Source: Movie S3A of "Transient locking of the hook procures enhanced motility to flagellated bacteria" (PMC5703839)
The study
The authors film fluorescently labelled flagellar filaments of bacteria swimming in restrictive media (soft agar or a liquid crystal) to study how filament and cell behave when the flagellar motor changes its direction of rotation.

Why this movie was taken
It is one of the liquid-crystal recordings. The cell is Salmonella strain EM800, which forms only one flagellum. It swims in about 12 wt% disodium cromoglycate, an aligned, anisotropic fluid already known to confine bacterial swimming to a line. The filament protein carries a cysteine labelled with a maleimide Alexa Fluor dye (546 or 488; which one is not stated here), shown in green. Rotation direction is inferred from filament shape: normal (left-handed) means counterclockwise; curly or semi-coiled (right-handed) means clockwise. Single panel, 100x fluorescence, 2 ms exposures, about 30 ms per frame; the clock runs 0.00 to 6.39 s. No scale bar is visible in the frames supplied. The circular arrow at lower left probably marks rotation direction, but this is not stated.

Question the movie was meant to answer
How do the filament's shape, position and rotation, and the cell's movement, behave over time around motor switching?

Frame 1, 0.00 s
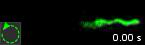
This Salmonella cell carries a single flagellum: a rotary motor in the envelope, driven by ions flowing through its stators, turns a flexible hook and a long helical filament of flagellin. Only the filament protein was deliberately labelled, so the dye reports filament shape. In other work, counterclockwise rotation keeps the filament a left-handed normal helix that pushes the cell body ahead. When CheY-P binding switches the motor to clockwise, the reversed torque can flip flagellin packing into right-handed curly or semi-coiled forms. With no second flagellum to form a bundle, any change in thrust comes from this one motor. The aligned liquid crystal hinders turning, so the experiment asks what a switch does to filament and cell when reorientation is largely blocked.

At the start, the filament extends from one side of a dim, diffuse patch that is probably the cell body, in about two shallow, long waves. This fits the normal form, and so counterclockwise rotation with the filament behind the body, although a projected image cannot show handedness. The broader bright region where they meet is probably the filament's base overlapping the body; a filament segment folded around the body is not excluded. One frame cannot establish swimming or its direction.

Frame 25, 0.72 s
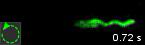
The motor is turning counterclockwise, and the cell is creeping forward body first with its filament pushing from behind. For roughly the first 0.1 s the helical wave is almost still and the cell hardly moves; the crests then run from the body toward the free tip at about 5 turns per second. A rotating helix that drives waves rearward pushes its body forward, and for a left-handed filament this means counterclockwise rotation. This supports the earlier reading of a trailing, pushing filament. The brief start could be the end of an earlier standstill.

Body and free tip shift together by about a third of a helical wavelength, mostly after 0.36 s, and the filament keeps its long, shallow waves, with no sign of a curly or semi-coiled form. If the wavelength is the roughly 2.2 µm known for normal filaments, the speed is only about 1 µm/s. Salmonella swims far faster in water, so drag in the liquid crystal probably limits this cell. It moves along its long axis without turning, consistent with confinement by the aligned fluid.

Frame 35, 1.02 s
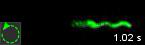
The motor keeps turning counterclockwise without a switch, and the filament continues to push the cell body ahead. Successive crests travel from the body toward the free tip at every step, a little over one and a half wavelengths in 0.3 s, so the filament turns at an apparent 5-6 Hz; faster rotation aliased by the 30 ms interval is not excluded, although the near-still wave and near-still cell at the start argue against it.

Over the same interval body and tip creep forward together by about a fifth of a wavelength, so most of the helix's turning slips through the fluid. In water, swimming E. coli turned its filaments at about 115 Hz (PMC7522084). The liquid crystal therefore probably slows this cell mainly by loading its motor. The filament keeps its normal-like waveform and the cell stays on its line.

The filament's axis, which began to one side of the body, now passes across the body's axis to the other side. An off-pole attachment carried round as the body slowly counter-rotates would do this.

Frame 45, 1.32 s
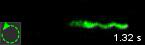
The motor is still turning counterclockwise without a switch, and the filament keeps pushing the cell body ahead. Crests keep running from the body to the free tip, roughly one and two-thirds wavelengths in 0.3 s, so the apparent rate stays near 5-6 Hz with no pause or reversal. The waveform remains long and shallow, as expected of a filament whose subunits stay in the normal packing.

Body and tip advance together by about a fifth of a wavelength, or about 0.12-0.13 wavelength per apparent turn. In water, E. coli with normal filaments gained 0.16 µm per turn with a helical pitch near 3 µm, or about 0.05 pitch (PMC7522084). If aliasing is not hiding faster turns, each turn here is at least as effective as in water, so the liquid crystal slows the cell by loading the motor.

The motor itself must turn faster than the filament appears to, because the body counter-rotates to balance torque. The body's own turning is not seen directly, but the filament's axis keeps moving away from the body's on its new side, far more slowly than the filament spins, as a slowly rolling body with an off-pole filament would show.

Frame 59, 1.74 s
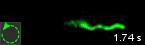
The motor keeps turning counterclockwise without a switch, and the filament still pushes the cell body ahead. Crests run rearward to the free tip by a little over two wavelengths in 0.42 s, so the apparent rate remains near 5-6 Hz. The filament keeps its long, shallow waves, with no lasting change that would suggest repacking into curly or semi-coiled form.

Body and tip creep forward together by just under a fifth of a wavelength, or a little under 0.1 wavelength per apparent turn, slightly less than just before. That is still not less than bacteria achieve in water, so heavy motor loading remains the simplest reason for the slow swimming.

The filament's axis drifts steadily farther to one side of the body, so that by the end its base slants away and the two axes lie roughly parallel but clearly apart. A steady drift over more than two filament turns is too slow for a wobble at the filament's own rate. It fits an off-pole attachment or bent hook carried round by slow body counter-rotation, and the cell's track remains essentially straight.

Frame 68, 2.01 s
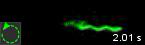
The motor probably keeps turning counterclockwise without a switch. Crests still run from the body to the free tip, and the filament's waveform at 1.80 s nearly recurs at 1.98 s, as that at 1.83 s does at 2.01 s. This gives one apparent turn in about 0.18 s, or 5-6 Hz, with no pause or reversal. Between these matching phases the tip advances by only about 0.1 wavelength, which agrees with the lower estimate in the previous note. The body's leading edge is too faint to confirm the same small step, but the normal-like filament is probably still pushing.

The filament's axis stays displaced to the same side of the body throughout, for more than one filament turn. A wobble locked to each filament turn is therefore unlikely. A bent hook or off-pole attachment remains possible if the body counter-rotates slowly; probably the aligned fluid also helps keep both parts nearly parallel to the track.

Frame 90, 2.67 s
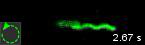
The motor keeps turning counterclockwise without a switch, and the normal-like filament still pushes the cell body ahead along the same line. Its long, shallow waves persist, giving no sign that flagellin has repacked into curly or semi-coiled form.

Body and tip advance together by just over a third of a wavelength in 0.66 s. The tip's progress is slight until about 2.22 s, when the crests also run tipward more slowly, near 4 Hz; both then quicken, to about 5-6 Hz. Over the whole interval the filament makes a little over three turns and the tip gains about 0.1 wavelength per turn. The early lag therefore reflects slower rotation at much the same yield per turn, as locally greater resistance in the liquid crystal would cause.

The filament stays offset to the same side of the body, but the offset is greatest near 2.25 s and then shrinks steadily. A slow swing out and back is what an off-pole attachment on a slowly counter-rotating body should give.

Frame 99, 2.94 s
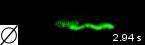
The motor has slowed and is pausing: counterclockwise rotation, running since the first tenth of a second, is interrupted. Crests run toward the free tip at roughly 5 Hz until about 2.91 s, after which the wave barely shifts by 2.94 s. Body and tip gain only about a tenth of a wavelength over the interval. The authors' rotation arrow gives way to a crossed circle at 2.94 s, probably their mark for no rotation, which also supports reading the arrow as counterclockwise rotation.

The filament stays long and shallow, as expected if torque has dropped but not yet reversed, so flagellin has not been driven into curly or semi-coiled packing. Without inertia to carry it, the cell should stop almost as soon as thrust does.

In other work, pauses accompany CheY-P action and can be incomplete or upcoming switches. That is a candidate here, but a mechanical stall against the liquid crystal or loss of stator drive would look the same.

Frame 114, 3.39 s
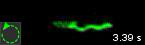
The motor has truly paused, for about 0.4 s in all, and by 3.36-3.39 s the filament is turning again. From 3.03 to 3.30 s the crests stay fixed, instead of making the one and a half turns expected at 5-6 Hz, and the body stops advancing, as it should without inertia.

The filament is not fully passive. As the pause begins, its free tip draws in toward the body by just over a third of a wavelength within about 0.1 s, while its base bows out beside the body and overlaps more of it. The crests do not run toward the body relative to the tip, as they would if clockwise rotation screwed the filament inward; if anything the helix slides back along its own path. The inward movement is several times faster than swimming. Elastic relaxation of the hook and proximal filament as torque falls fits best, although clockwise turning too fast to sample, or tilt, is not excluded.

Between 3.30 and 3.36 s the filament springs back out by about a quarter wavelength, just as rotation resumes. The crests then run tipward, the body edges forward, and the authors' arrow returns at 3.39 s. The shallow waves show no curly or semi-coiled form, so this looks like a pause without a completed switch.

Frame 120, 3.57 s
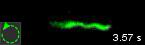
The motor is running counterclockwise again, and the filament is once more pushing the cell body ahead. Crests travel from near the body toward the free tip at every step, roughly one and a third to one and a half wavelengths in 0.18 s, or about 7-8 Hz. The filament therefore turns faster than before the pause, unless turns are aliased.

The body's front advances by a little under a fifth of a wavelength and the tip by about an eighth, so body and filament move off together at the length they had before the pause. The hook and filament base seem to have recovered quickly. The base also moves back toward the body's axis, resuming the slow sideways drift that preceded the pause.

The long, shallow, normal-like form returns without an intervening curly or semi-coiled shape. The cell resumes the same direction along its line, which strengthens the reading of a pause without a completed switch. What interrupted the torque remains unknown.

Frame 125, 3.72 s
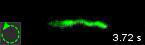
The motor keeps turning counterclockwise, and the filament still pushes the body ahead, faster than before the pause. Crests run toward the free tip at every step, and waveforms 0.12 s apart nearly recur (3.57 with 3.69 s, 3.60 with 3.72 s). That is about 8-9 Hz, against 5-6 Hz earlier, if no turns are aliased. At high load a motor delivers nearly constant torque, so a faster filament could mean less local drag in the liquid crystal, or more stators engaged. One short interval cannot separate these.

The body creeps forward by about a tenth of a wavelength and the tip by somewhat more, mostly in the last step. Tip position depends partly on helix phase, so the small difference need not mean a change in length; the yield stays near 0.1 wavelength per turn. The filament's axis crosses the body's axis again, back toward the side on which it lay at the start, as expected if an off-pole attachment is being carried round. The normal-like waveform persists, with no sign of repacking into curly or semi-coiled form.

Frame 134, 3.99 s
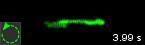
The motor keeps turning counterclockwise and the filament still pushes the body forward. Crests run toward the free tip at every step, a little over two wavelengths in 0.27 s, or about 8 Hz unless turns are aliased. The rise in rate noted after the pause has therefore lasted; lower drag or extra stators remain equally possible. The body's front advances by about a fifth of a wavelength and the tip by somewhat less, again near 0.1 wavelength per turn.

What changes is the filament's shape nearer the body. From about 3.90 s its middle looks stretched and nearly straight while the distal wave persists, and by 3.99 s its base lies beside the body, now on the side opposite to that before the pause. A bent hook displacing the base, elastic stretching under the faster rotation, or bending out of the focal plane could flatten the projection; a local change in flagellin packing is possible but unproven. The change is neither clearly curly nor semi-coiled, and crests still move tipward, so it does not indicate a switch.

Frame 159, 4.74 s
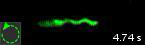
The motor stalls a second time. Crests run tipward at about 10 Hz until 4.11 s, slow to about 4 Hz, then stand almost still from roughly 4.29 to 4.50 s, drifting slightly back toward the body by about a tenth of a wavelength. The body and tip stop with them. From about 4.5 s the crests run tipward again, reaching 7-8 Hz by 4.74 s, and the filament pushes the cell on along the same line; net advance over 0.75 s is about 0.3-0.4 wavelength. The authors' arrow stays unchanged, so they did not mark this stop.

Unlike the first pause, the free tip does not draw in toward the body. Torque may have been held, as in a mechanical stall against the liquid crystal that keeps the hook wound, whereas in the first pause torque probably fell away; a brief motor pause is equally possible. Direction is the same before and after, and no curly or semi-coiled form appears, so again no switch was completed.

The stretched middle of the filament regains its waves by 4.11 s, so the flattening was transient. During the stall the base comes to bow out beside the body, then lies closer to the body's axis by 4.62-4.74 s, as a flexible hook or an off-pole attachment would allow.

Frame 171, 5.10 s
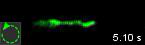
The motor keeps turning counterclockwise, and the filament pushes the body ahead along the same line, most clearly after 4.92 s. Crests travel toward the free tip at every step, at about 6 Hz at first and nearer 9 Hz by the end. The recovery from the second stall is therefore complete, with rotation again faster than before the first pause unless turns are aliased.

The body's faint front gains about a third of a wavelength but the tip only about half as much, so the cell looks slightly longer. From about 4.9 s the filament's middle dims, and it flattens while the distal wave persists, as around 3.9 s. The flattening is thus recurrent, and both times it comes with fast rotation. Meanwhile the filament's axis swings back across the body's. At such a crossing an off-pole filament lies above or below the body, so bending out of focus probably explains the dimming; elastic stretching under load or a local, reversible change in flagellin packing remains possible. The distal wave stays normal-like, without a clear curly or semi-coiled form.

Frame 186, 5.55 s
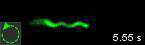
The motor keeps turning counterclockwise, and the filament still pushes the body ahead on the same line. From 5.10 to 5.37 s crests run tipward at nearly a third of a wavelength per 30 ms step, or 9-10 Hz, among the fastest apparent rotation so far; the rate then drops abruptly, to about 5 Hz by 5.55 s. Such a fall at unchanged direction could mean locally greater drag in the liquid crystal or the loss of a stator.

The tip gains about a third of a wavelength and the body's faint front nearly as much, about 0.1 wavelength per turn, and most of the recent lengthening is undone. The filament's middle stays flat and dim while rotation is fast, then regains its waves from about 5.40 s as rotation slows, so that by 5.55 s a normal-like helix runs continuously from the body. Reversible elastic stretching, or bending out of focus at a mobile hook, explains this more simply than lasting flagellin repacking. The filament's axis passes to the other side of the body again. No curly or semi-coiled form appears.

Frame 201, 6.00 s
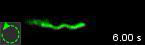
The motor keeps turning counterclockwise without a switch, and the filament pushes the body ahead on the same line, at an apparent rate that stays near 5-6 Hz. Crests travel toward the free tip at every step, nearly two and a half wavelengths in 0.45 s, and waveforms about 0.2 s apart nearly recur (5.64 with 5.85 s, 5.76 with 5.94 s). Unless turns are aliased, the 8-10 Hz before was a temporary rise. Locally varying drag in the liquid crystal explains that simply; stator loss is possible.

Body front and tip each gain about a fifth of a wavelength, again about 0.1 per turn, so earlier changes in apparent cell length have not accumulated.

The proximal filament dims and flattens briefly at 5.70-5.76 s, then regains its waves. By 5.94-6.00 s its base lies alongside the rear of the body, clearly offset to the side it occupied before the first pause, supporting a bent hook or off-pole attachment. No curly or semi-coiled form appears.

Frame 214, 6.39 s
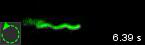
The motor ends the movie turning counterclockwise, and the filament still pushes the cell body ahead on its line. Crests run toward the free tip at every step, about two and a third wavelengths in 0.39 s, so the apparent rate is near 6 Hz unless turns are aliased. This strengthens the view that the 8-10 Hz seen earlier was temporary.

The tip gains just over a quarter wavelength and the body's faint front somewhat less, about 0.1 wavelength per turn, so most turning still slips. The filament's base stays beside the rear of the body on the same side. Over the whole movie the filament's axis has swung from one side of the body to the other and back about once every 4 s, far slower than it spins. An off-pole filament on a slowly counter-rotating body would do this.

Overall, this cell stopped twice, from about 2.9 to 3.3 s with the filament drawn in and from about 4.3 to 4.5 s without, and was also nearly still in its first tenth of a second. Each time it went on in the same direction. Without a clear curly or semi-coiled form, it probably never completed a clockwise switch; whether the stops were aborted switches or stalls remains open.

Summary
One rotary motor turns this cell's only flagellar filament through a flexible hook. Crests running from body to free tip, together with the long, shallow, normal-like waves, indicate counterclockwise rotation of a left-handed helix pushing the body ahead. After a near-standstill in the first tenth of a second, the filament turned at an apparent 5-6 Hz until about 2.91 s, far below the roughly 115 Hz measured for E. coli in water (PMC7522084), so the liquid crystal probably loads the motor heavily. From about 2.9 to 3.3 s crests and body stopped and the free tip drew inward; at 3.30-3.36 s the filament sprang back out and crests again ran tipward. The apparent rate rose to 8-10 Hz, fell to zero again from about 4.29 to 4.50 s without any drawing-in, returned to 7-10 Hz, and settled at 5-6 Hz after about 5.4 s. The filament's middle flattened and recovered, mainly near 3.9-4.1 and 4.9-5.4 s. Its axis swung slowly from one side of the body to the other and back, about once every 4 s. Over 6.39 s the cell advanced nearly three and a half wavelengths along one line in about 34 apparent turns, 0.1 wavelength per turn, or a little over 1 µm/s if a wavelength is 2.2 µm.

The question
The movie answers partly. It clearly shows counterclockwise swimming: a normal-like filament trails, crests run tipward at every resolved step outside the stops, and the cell creeps forward without turning. It also shows two clear stops. In the first, marked by the authors' crossed circle (2.94-3.36 s), the filament draws in by over a third of a wavelength and its base bows beside the body. In the second, unmarked, it does not draw in. Swimming resumes in the same direction after both. A completed switch does not appear: no clear curly or semi-coiled form, sustained reversal or filament wrapping is seen, and the filament stays behind the body. In a companion recording from this set, a longer standstill ends with the filament lying along and ahead of the body, which never happens here. The consequences of clockwise rotation therefore remain unanswered by this movie. Handedness is not visible in projection. Sampling at 30 ms could alias faster turns, but the cell stopped whenever the apparent rotation did and went faster when it rose, which argues against that.

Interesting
1. The filament drew in during the first pause within about 0.1 s and sprang back in about 0.06 s, with no crests running bodyward relative to the tip. Relaxation and reloading of the hook and proximal filament fits best; a fast, brief clockwise torque or tilt is not excluded. A companion cell shows a similar draw-in and recovery, so it is repeatable. Comparing pauses in wild-type and cheY-deleted cells, with faster imaging in depth, would test for an aborted switch.

2. The second stop lacked this draw-in. One guess is that the motor kept its torque and was held by the liquid crystal, whereas in the first pause torque fell. The apparent rate also rose to 8-10 Hz around it, then fell. Local drag could have varied, or stator number could have changed. I am fairly sure of the stop and the rates, and unsure of the causes. Kilohertz imaging with labelled stators, repeated in uniform viscous fluid, would separate these.

3. The filament's axis swung across the body about once every 4 s, and its middle flattened mainly when rotation was fastest. The swing probably reports an off-pole attachment carried round by slow body counter-rotation, which would mean the body turns more than twenty times more slowly than the filament. The flattening could be elastic stretching, bending out of focus or reversible local repacking. I am confident of both observations, less so of the mechanisms. Labelling body and hook, imaging in three dimensions and using stiffer-hook mutants would test this.

